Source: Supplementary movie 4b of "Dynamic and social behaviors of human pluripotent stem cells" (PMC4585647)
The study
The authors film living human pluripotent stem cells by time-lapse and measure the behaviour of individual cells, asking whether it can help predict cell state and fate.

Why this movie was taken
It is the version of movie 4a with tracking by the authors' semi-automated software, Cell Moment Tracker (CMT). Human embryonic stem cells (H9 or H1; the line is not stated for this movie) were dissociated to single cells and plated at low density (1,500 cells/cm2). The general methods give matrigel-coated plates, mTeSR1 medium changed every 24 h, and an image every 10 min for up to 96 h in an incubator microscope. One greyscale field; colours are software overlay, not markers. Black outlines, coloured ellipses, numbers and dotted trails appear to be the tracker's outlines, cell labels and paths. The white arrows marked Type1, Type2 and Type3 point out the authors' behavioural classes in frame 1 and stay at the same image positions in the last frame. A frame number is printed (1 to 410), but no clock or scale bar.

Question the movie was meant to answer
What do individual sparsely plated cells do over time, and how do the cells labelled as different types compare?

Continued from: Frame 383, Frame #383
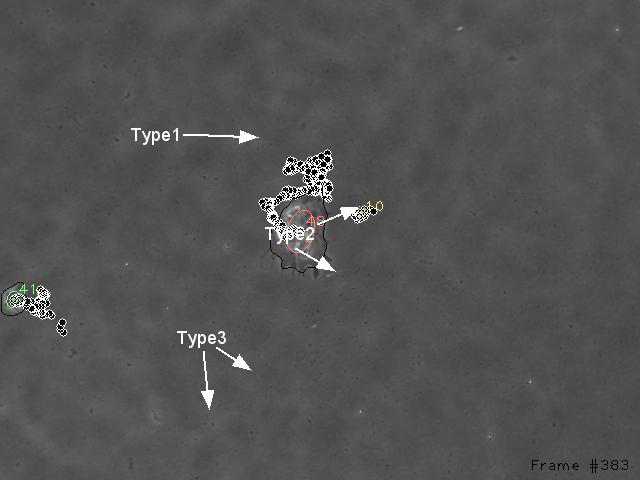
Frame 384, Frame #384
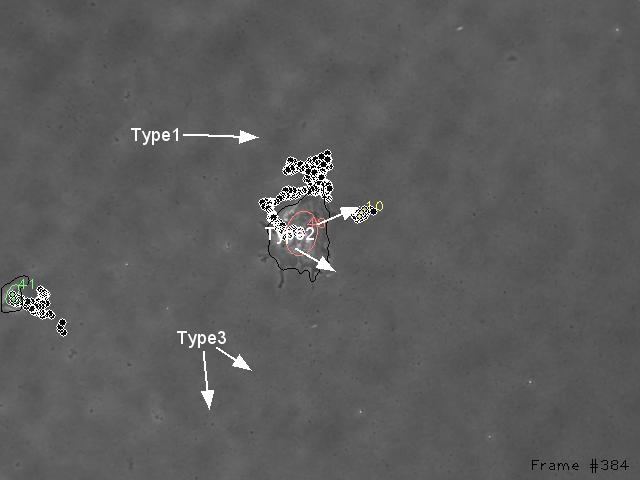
The Type1 colony, with its Type2 recruits, begins to ease out of its contraction within about 10 minutes, mainly by strengthening narrow processes that were already in place. A thin thread beyond the lower margin becomes a dark finger, and a row of short fingers along that edge persists. On the side facing group 41, a small tooth lengthens into a distinct arm. Membrane and actin are therefore probably pushing back along retraction fibres still held to matrigel by integrins, although the clearer tooth could partly be the tracker now including those threads. The colony's area rises by several percent, which fits slight flattening. Earlier thin arms often failed, so this may not lead to respreading.

The bright bodies inside keep their arrangement, so the small dimming of the interior does not indicate a change in their fate. Group 41 pushes out a corner on the side facing the colony but hardly travels, so this does not yet signal a reversal. No division is visible.

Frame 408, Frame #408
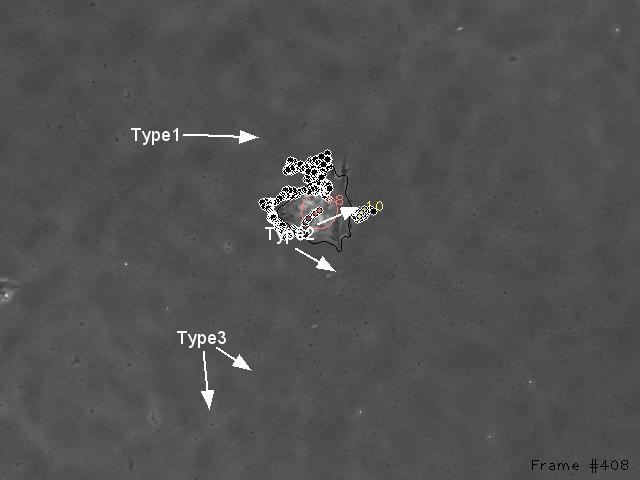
The Type1 colony, with its Type2 recruits, re-anchors and then crawls as a unit, over about 4 h, toward cell 10's old site and away from group 41. By frame 388 the long finger I noted is gone, but the sheet has a scalloped lower edge and by frame 396 holds matrix at corners on several sides. New arms then reach out on the side away from group 41. By frame 404 the lower margin pulls in sharply, and by the end the rear tapers while a concave front hangs between arms. Probably integrin adhesions at the arm tips hold as actomyosin contraction releases the rear, with cadherin junctions passing the pull through the group. The bright bodies gather into a mound carried behind a thin leading sheet. The colony ends about 15% smaller than it began, so net travel comes without growth, and no division is visible.

Group 41 reaches the field edge, where only part of a spread body with a bright granule remains. Its missing label probably reflects the tracker losing it at the border, so its fate is unresolved.

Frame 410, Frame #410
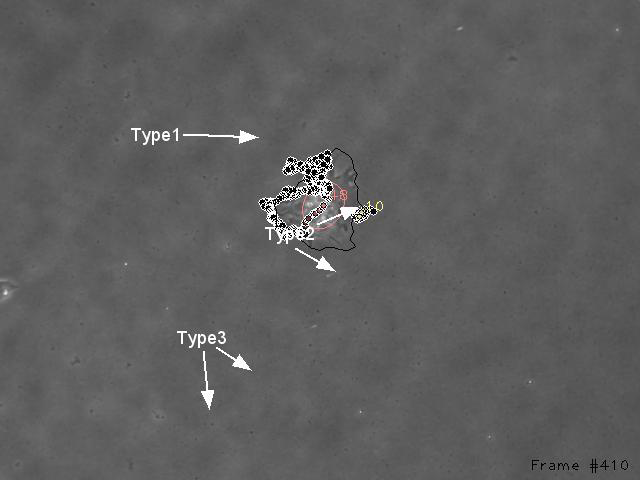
The Type1 colony, with its Type2 recruits, converts its leading arms into a broad front over about 20 minutes, reaching cell 10's old site. The space between the upper arms fills, the lower point widens, and the front between them moves forward and is much less concave. Probably the arm tips anchored through integrins, letting actin-driven sheets spread beside them. The area rises by about 15% while the tapered rear barely moves, so the colony is mainly flattening and reaching forward, too fast to be growth, and no division is visible. Group 41 slips further out of the field, its fate still unresolved.

By the end, about 68 h at 10 min per frame, this colony is the only whole group in view, still carrying many bright remains, and it covers about a quarter less matrix than at frame 216. The Type3 start sites are empty, but one daughter of Type3 cell 1 joined cell 2's group, whose remnant is group 41, so that lineage is not proven lost. Early grouping and later recruitment accompanied persistence here; however, other groups also died, so this small sample cannot show that contact caused survival.

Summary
Dissociated human embryonic stem cells survive by gripping matrigel through integrins, balancing actin protrusion against actomyosin contraction, and rebuilding cadherin contacts; these molecules are inferred, not imaged. The untracked version of the recording shows about eleven divisions in the first 18 h (10 min per frame), including Type1 cells 13 and 15 (frames 6, 13), Type2 cell 9 (25) and Type3 cells 1 (about 46) and 8 (110). Deaths kept pace: most cells were lost, many at the abrupt clearance between frames 131 and 132 (about 22 h), probably a medium change. The Type1 group came together by frame 17, replaced lost members by division, and became a continuous sheet after the clearance. The Type2 cells 9 and 10 met, moved as one group, and joined that sheet at about 32-35 h (frames 190-210). A second clearance followed 22.7 h after the first (frames 267-268). The colony then cycled between spreading and contraction until about 68 h while bright remains accumulated inside it. It ended about a quarter smaller than at frame 216, while group 41 was leaving the field.

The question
Largely. A later paper describes the three classes, apparently from this study, as cells that form a colony, join a colony, or fail to form one (PMC5428844). The movie fits: Type1 cells aggregated and divided within one lasting group; Type2 cell 9's daughters gathered with cell 10 and joined it; Type3 daughters dispersed. Cell 1's daughters parted by frame 51, one becoming fragments by frame 116 and the other joining cell 2's group, whose remnant is group 41. Cell 8's daughters left in opposite directions; one died by about frame 200 and the other was gone by frame 132. Division therefore did not separate the types; staying together did. Travel did not either: cell 1 went far while cell 8 stayed local. Because the classes are defined by outcome and each has few cells, the movie cannot show that early behaviour predicts fate or that contact caused survival, although direct contact favours survival and division in related work (PMC4110749).

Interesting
First, every cleavage I could resolve came before the first clearance. Later, cells rounded within the sheet (frames 199-203, 243-246) without visible daughters. Thick sheets may hide cleavage, or stress may have slowed the cycle. I am confident of the early divisions, less of their later absence. A nuclear reporter would count births.

Second, dying cells seem to stay in the colony. Bright bodies rose from about two at frame 190 to five at 216, after the recruits joined, and nine at 369, and several bright cells turned into pale swollen spheres (frames 289-292, 307-309, 317-319). Hidden death could balance division and explain the lack of growth. This is fairly likely; a live caspase dye would test it.

Third, the surviving colony almost certainly has mixed ancestry, since Type1 and Type2 founders merged. Contact was not always protective: sisters 11 and 26 parted by frame 67, rejoined by about frame 80, and their group collapsed at frame 132. Junction maturity may matter more than touching. This is speculative; an E-cadherin reporter, with and without ROCK inhibitor, could relate junction lifetime to survival.

